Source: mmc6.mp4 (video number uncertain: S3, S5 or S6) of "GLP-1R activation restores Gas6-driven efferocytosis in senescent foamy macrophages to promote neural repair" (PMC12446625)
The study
The authors study how macrophages handle myelin debris after spinal cord injury. They culture bone marrow-derived macrophages from C57BL/6 mice, load them with myelin debris (1 mg/mL, 12 h), and test their uptake of apoptotic cells (efferocytosis), with or without drug pretreatment.

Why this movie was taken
It is one of a series of live recordings of macrophages co-cultured with mouse cortical neurons made apoptotic with staurosporine. Which condition is shown is unsure: by file order it may be debris alone, debris after the p53 inhibitor pifithrin-β (10 µM), or debris after the GLP-1 receptor agonist exendin-4 (400 nM). Imaging is label-free optical diffraction tomography; grey levels are optical contrast, with no fluorescent marker. No label in the frames identifies individual objects. Single panel; the printed clock runs from 00:00:00 to 01:20:00 (80 min), about 4 min per distinct frame if evenly spaced. Scale bar 5 µm.

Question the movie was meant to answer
How does a macrophage in this condition interact with apoptotic cells over 80 min, and does it take any up?

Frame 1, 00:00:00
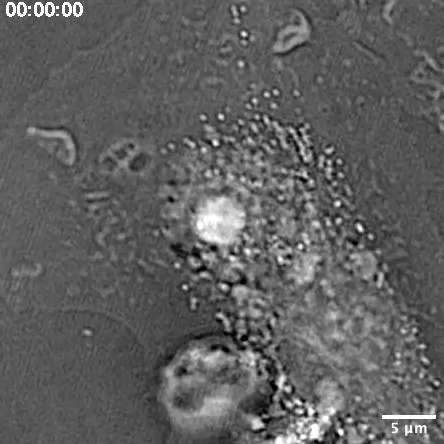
A debris-loaded macrophage is spread across the field, and its handling of dying neurons is about to be tested. Normally, a macrophage recognises phosphatidylserine on an apoptotic cell, pushes an actin-driven cup around it, seals it into a phagosome and degrades it by fusion with lysosomes. Myelin adds a heavy cholesterol and lipid load that must be stored as droplets or exported, and the experiment asks whether a cell so burdened can still bind and engulf a corpse, possibly with drug help.

The macrophage already looks foamy: hundreds of submicron, highly refractile granules crowd its body and thin out toward the periphery. Refractive index makes the contrast, so these are probably lipid droplets, with some lysosomes or residual myelin among them. The smoother, mottled area among them may be the nucleus. A few low-index vacuoles lie beside the granular body, probably fluid-filled macropinosomes in thin lamella.

Two objects are candidate prey. A rounded, vacuolated body about 9 µm wide abuts the granular margin, consistent with a shrunken apoptotic neuron. A dense sphere of about 4.5 µm overlaps the granular cytoplasm; it could be an apoptotic fragment or condensed nucleus, either already internalised or resting on top. One frame shows contact, not uptake.

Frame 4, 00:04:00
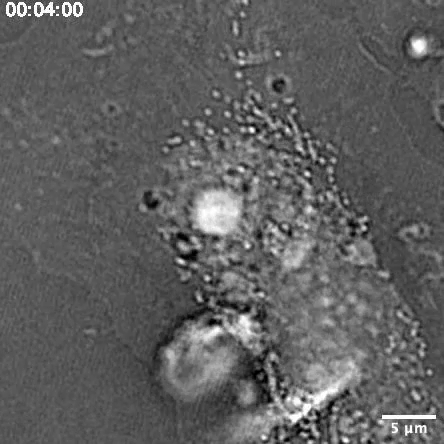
The macrophage and the rounded body are still in contact, and the contact zone is being remodelled, but nothing has been engulfed. The body has moved about 2-3 µm along the granular margin, and its separate vacuoles have given way to streaked material. Dense material now lies where it meets the macrophage, and a small round profile sits beside it. Actin-driven membrane folding against a corpse could produce this, but so could blebbing of the dying cell or a change in focal level. The body could even be a raised lobe of the macrophage itself.

The dense sphere has shifted only about 1 µm, in the same direction as nearby granules, so it is probably carried by the macrophage, either inside it or firmly bound.

In the thin lamella, the curved folds and vacuole cluster seen earlier are gone, and new low-index vacuoles lie elsewhere. Such fast turnover fits ruffling and macropinocytosis, suggesting that the lipid load has not stopped membrane activity. The smooth oval, probably the nucleus, now has a dense fold along one edge.

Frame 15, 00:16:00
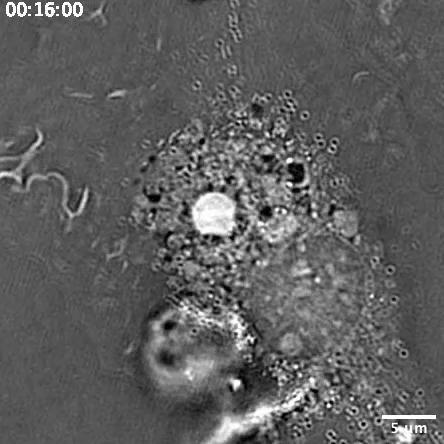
The macrophage keeps hold of the rounded body but has not engulfed it. Over these 12 minutes its granular cytoplasm settles into a curved band along the shared margin, partly overlapping the body. This could be a shallow phagocytic cup, or simply cytoplasm spreading under or over a neighbour. The band does not advance around the body's free side, so binding seems to outpace closure. Other bone marrow-derived macrophages take up apoptotic thymocytes within a 15-minute assay (PMC10313764), though thymocytes are different prey.

The body's two vacuoles are visible again by 8 minutes and persist, so their earlier loss was temporary or focal. The small profile beside it becomes compact and dense, perhaps an apoptotic fragment.

The cell is already on the move: its probable nucleus shifts about 3 µm toward the granule-rich side, while the dense sphere barely moves, so the nucleus is closing on a stationary cytoplasm. That granular cytoplasm now carries several new vacuoles, one over 1 µm wide. New branched folds beyond the granules suggest continued ruffling, though the granules' ring-like look indicates a focus shift. The dense "nuclear" fold no longer crosses the nucleus by 8 minutes, so it was probably overlying membrane or a cell border.

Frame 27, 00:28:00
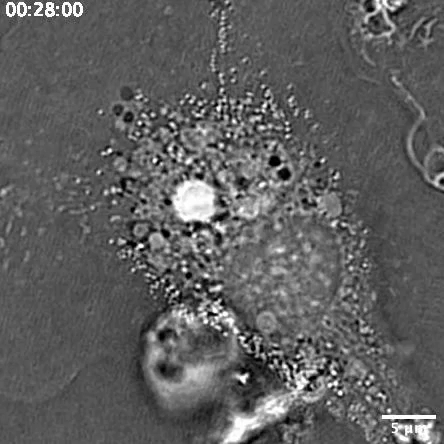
The macrophage is shifting its body rather than closing around the rounded body. Its nucleus moves about 3 µm over these 12 minutes, and from 20 minutes the dense sphere, vacuoles and granule mass travel with it, covering just over 2 µm together, away from the lamella on the nuclear side. The rounded body lags, drifting about 1 µm or less the other way. The granular band that overlapped the body becomes shallower at 24 minutes but still lies over the near edge at 28, and beyond the body it straightens into a strip along the cell margin. Because it never advances, the cup reading weakens: this is probably cytoplasm lying over or under a neighbour, or an attempt that has stalled.

A thin wavy membrane fold touches the body's free side at 20 and again at 24 minutes, and is gone by 28. It is probably a passing ruffle, so membrane does reach that side but does not stay or wrap it.

The dense sphere is carried by the macrophage and is quite possibly internalised, though entry was never seen.

Two low-index vacuoles now persist side by side for 8 minutes, while three more appear at the advancing edge. Large curled folds arise in the far lamella, so ruffling continues, probably with macropinocytosis.

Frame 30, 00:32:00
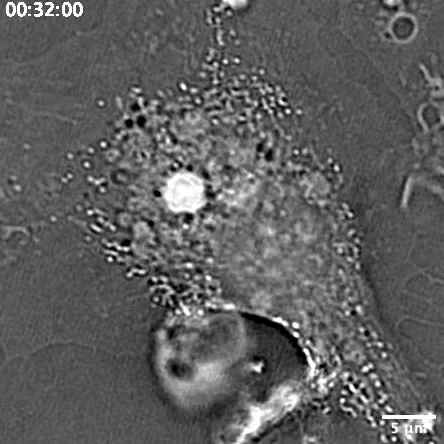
The macrophage abruptly pulls its margin away from the space beside the rounded body, the opposite of a closing cup. In four minutes the granular strip withdraws about 3 µm and becomes a smooth concave edge, opening a low-index gap that is probably medium. The nucleus moves about 2 µm in the same general direction and the dense sphere just over 1 µm, so much of this is the whole cell body advancing, with local retraction added on top. A taut arc between two held points, the remaining contact with the body and the dense streak beyond the small fragment, suggests actomyosin tension between adhesions. An open pocket of membrane forming around the prey is possible, but the body's far side remains uncovered, and granules still lie over its near edge.

The body and fragment move about 1-1.5 µm toward the gap, perhaps tugged by remaining attachments or simply released from crowding.

At the opposite edge, the three vacuoles persist and sit about 1 µm farther inward, while the older pair looks smaller. This fits macropinosomes maturing and losing fluid, although focus could change their apparent size.

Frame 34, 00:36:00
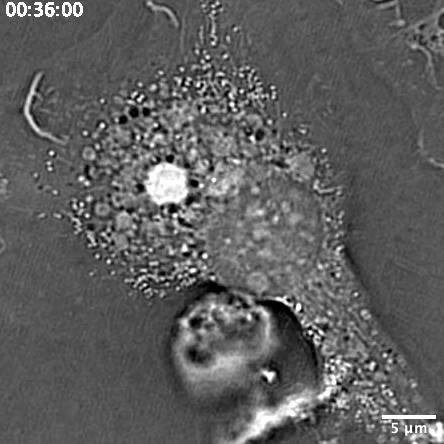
The macrophage and the rounded body are separating along much of their border, so uptake looks less likely for now. The granular cytoplasm that overlapped the body's near edge has pulled off, leaving a narrow low-index wedge. Contact is now limited mainly to the thin margin beside the nucleus. Nucleus and dense sphere move almost 2 µm away, now as one with the granule mass, while the body slides about 2 µm along the margin into the concave pocket. This partly refills the gap without any membrane visibly rising around the body's free side. Cell migration with a few remaining tethers pulling the body along would explain this; passive slipping is also possible.

The uncovered body shows more small vacuoles and dense specks, perhaps continuing degeneration, though losing the overlying cytoplasm or a focus change could reveal them.

Several small vacuoles keep their places around the dense sphere as it moves, which favours a position inside the cytoplasm. A new curved ridge about 7 µm long beyond the granules suggests ruffling continues.

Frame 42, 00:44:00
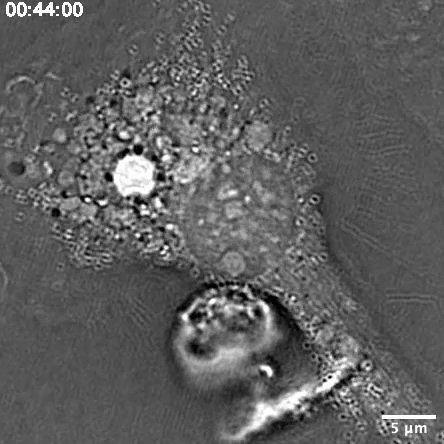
The macrophage is now crawling steadily away while the rounded body stays behind. Nucleus and dense sphere advance together by about 3 µm in 8 minutes, roughly 0.4 µm per minute, but the body shifts only about 0.5 µm. Granules and a low-index vacuole spread into the lamella ahead of the sphere, close to the end of the curved ridge seen at 36 minutes, so ruffling and spreading are going on at the same front. The rear narrows into a straighter tail as its outer margin moves inward by about 2 µm, as expected if actomyosin contracts behind the leading edge.

Contact with the body shrinks at 40 minutes to a short stretch beside the nucleus, with low-index pockets on both sides. By 44 the front-side pocket has closed and small granules again line the body's near edge, so the contact is being remade as the margin slides past. The body hardly follows, so any adhesion must slip, stretch or turn over. No membrane rises over its free side: binding still does not lead to engulfment.

The dense sphere keeps its size and several neighbouring vacuoles through this longer displacement, strengthening an intracellular position, although its identity and entry remain unseen.

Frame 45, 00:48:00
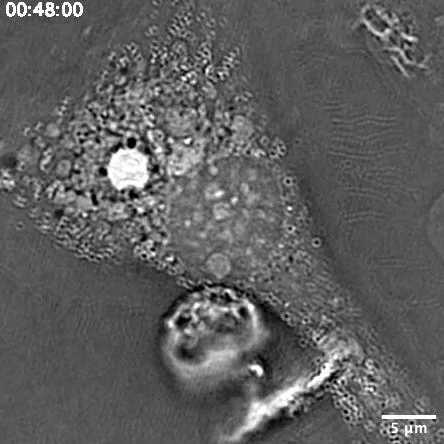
The macrophage keeps crawling, but now the rounded body travels with it. The nucleus shifts 1.2-1.4 µm and the dense sphere just under 1 µm, while the body moves about 1-1.2 µm in roughly the same direction. The small fragment and the dense streak move only about 0.5 µm, so whole-field drift is an incomplete explanation and the fragment is not rigidly fixed to the body. The body stays beside the same part of the nuclear margin, so adhesion there is probably holding. Together with the earlier lag, this suggests intermittent grip and slip. No membrane advances over the free side, and the body's vacuoles keep their arrangement: it is being towed, not engulfed.

Granules fan farther into the front while the rear's outer margin draws in by 1-2 µm, consistent with continued protrusion and rear contraction. Vacuoles again move with the dense sphere. In the thin lamella to the side, beyond the flank that carries the nucleus, branched folds 8-9 µm long appear within four minutes, probably ruffles of a thin neighbouring cell.

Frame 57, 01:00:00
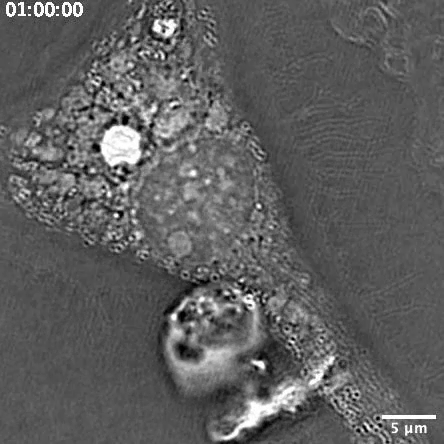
The macrophage keeps migrating and leaves the rounded body behind again, as grip gives way to slip. The round intranuclear profile, perhaps a nucleolus, advances about 4 µm in 12 minutes while the body barely moves. Contact now lies where the cell body narrows into the tail, and no membrane covers the body's free side. The tail's outer margin draws in by 2-3 µm and lengthwise striations stand out, possibly actin bundles; rear contraction could be driving the nucleus forward. The dense sphere advances only about 2 µm, so the nucleus closes on it, while its small vacuoles stay beside it, still favouring an intracellular position.

The new event is at the front: a dense particle nearly 2 µm wide enters view and moves rearward about 2 µm from 56 to 60 minutes, against the cell's advance, ending among the granules. It may be an apoptotic fragment carried on retrograde actin flow or inside a phagosome moving along microtubules; an endogenous dense organelle is also possible. Its capture was not seen.

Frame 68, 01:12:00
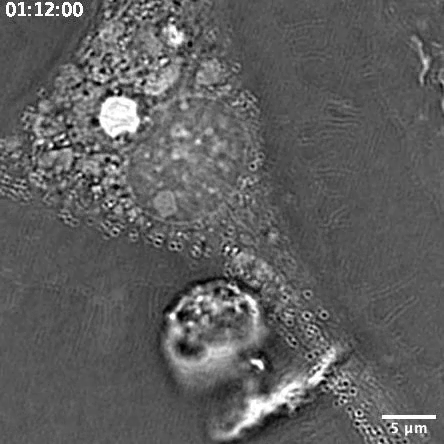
The macrophage detaches its main cell body from the rounded body and keeps migrating. The intranuclear profile advances steadily, nearly 4 µm in 12 minutes, while the rounded body, its small fragment and the dense streak barely move. By 68 minutes a low-index gap separates the nuclear margin from the body, and it widens to 2-3 µm by 72. Only the narrow tail still runs alongside the body, with no membrane over its free side. Adhesion has probably given way here, and the body may be held by the substrate. The tail granules look sparser, as if the tail is thinning, though focus may contribute.

The front particle moves rearward another 2-3 µm until 68 minutes, then turns forward with the cell. It is therefore probably held inside, perhaps in a phagosome that met the slower perinuclear cytoplasm, but its entry remains unseen. The dense sphere advances about 2.5 µm, so the nucleus closes on it further. Its unchanged size gives no sign of digestion. At the side, granules draw inward, leaving a striated process, possibly a retracting protrusion.

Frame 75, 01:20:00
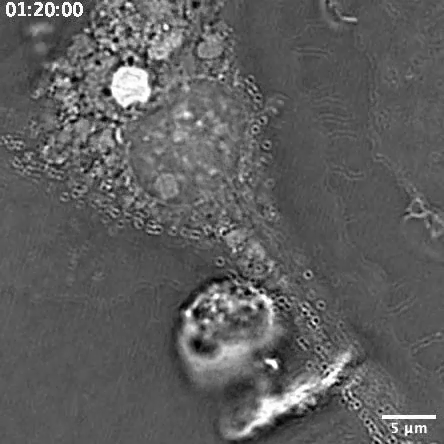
The macrophage ends the recording without engulfing the rounded body, and its cell body pulls farther away. The nucleus advances only about 1.6 µm in 8 minutes, slower than before, and the gap at its margin widens to 3-4 µm. The body, fragment and dense streak shift together by 1.1-1.4 µm sideways against the tail, roughly across the nucleus's path, while fine structure in the surrounding lamella stays put. The substrate therefore does not hold the body firmly; the three are probably linked, perhaps parts of one dying cell, and dragged by adhesion to the tail, which shifts the same way.

The dense sphere moves about 3 µm and outpaces the nucleus, but it slides along the nuclear edge, so the distance between their centres stays near 8.5 µm; small vacuoles are still beside it. Forward cytoplasmic flow or microtubule motors could do this. The front particle leaves view.

Over 80 minutes this macrophage ruffles, migrates and binds a probable corpse, but never closes a cup around it. The sphere is probably inside, but its entry was never seen, and its apparent diameter falls only slowly, from about 4.4 to 3.7 µm overall, partly as focus sharpens. One cell of uncertain treatment cannot show whether debris or a drug is responsible.

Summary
A macrophage clears a corpse by binding exposed phosphatidylserine, driving an actin cup around it and sealing it into a phagosome for digestion. This macrophage starts packed with refractile granules, probably lipid droplets and lysosomes from its myelin meal. It touches a rounded, vacuolated body about 9 µm wide, probably an apoptotic neuron. Cytoplasm overlaps the body's near edge from 8 to 32 minutes without advancing, and a thin fold touches the free side at 20-24 minutes without staying. At 32-36 minutes the margin retracts, the overlap is lost and a medium-like pocket opens. The nucleus is moving from the start, about 6-7 µm between 4 and 28 minutes, fastest at 28-36 minutes (about 0.5 µm per minute). Its probable nucleolus covers another 15 µm by 80 minutes, as the cell polarises and leaves a striated tail. The body alternately lags and follows, separates from the main cell body by 68-72 minutes, and remains beside the tail at 80. Ruffles and short-lived vacuoles suggest continuing macropinocytosis. A dense sphere stays among the granules throughout. Its apparent diameter falls from about 4.4 to 4.0 µm by 28 minutes, while focus sharpens, then slowly to 3.7 µm.

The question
The movie answers partly. This macrophage holds prolonged, intermittent contact with the rounded body but does not engulf it. The 28- and 36-minute frames show the free side uncovered and then the margin pulled back; 60 and 80 minutes show the body still outside as the nucleus moves on. Whether any uptake occurred is unclear. The dense sphere is already present at 00:00 and is probably internal, so it may be prey taken up earlier; in another recording of the series, of unstated condition, ruffles repeatedly cover a similarly refractile sphere of about 5 µm, which ends embedded at the cell edge. The front particle was probably carried inside by 72 minutes, but its entry was not seen. Without an apoptotic-cell label, prey identity is inferred. Myelin-laden macrophages take up fewer apoptotic cells in other work (PMC4858887), but one cell of unknown treatment cannot show a debris or drug effect.

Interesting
1. Small low-index vacuoles stay beside the dense sphere as it moves (36-80 minutes). They could be endosomes or macropinosomes docked on a phagosome, with the sphere's slow shrinkage after 28 minutes reflecting compaction or digestion. Confidence in co-movement is high, in identity and true shrinkage low. Test with pH-sensitive apoptotic-cell dye, LAMP1 reporter, fluid-phase dextran and full refractive-index volumes.

2. The body lags, follows at 44-48 minutes, then lags again, and later shifts with the tail. Binding may work while cup closure fails; in other macrophages closure needs Mertk-driven calcium entry and myosin contraction (PMC10313764). The contact may instead be non-specific adhesion. Confidence is moderate for intermittent grip, low for cause. Test with annexin V and F-actin reporters, and by blocking MerTK or integrins.

3. The nucleus is already travelling while cytoplasm still overlaps the body, and the cell becomes polarised as contact loosens (28-60 minutes). Migration therefore comes before the loss of overlap and could compete with cup formation for actin or pull the contact apart, or simply coincide with failed uptake. Confidence is high for this order, low for competition. Test by tracking many cells with and without corpses, and by inhibiting ROCK.

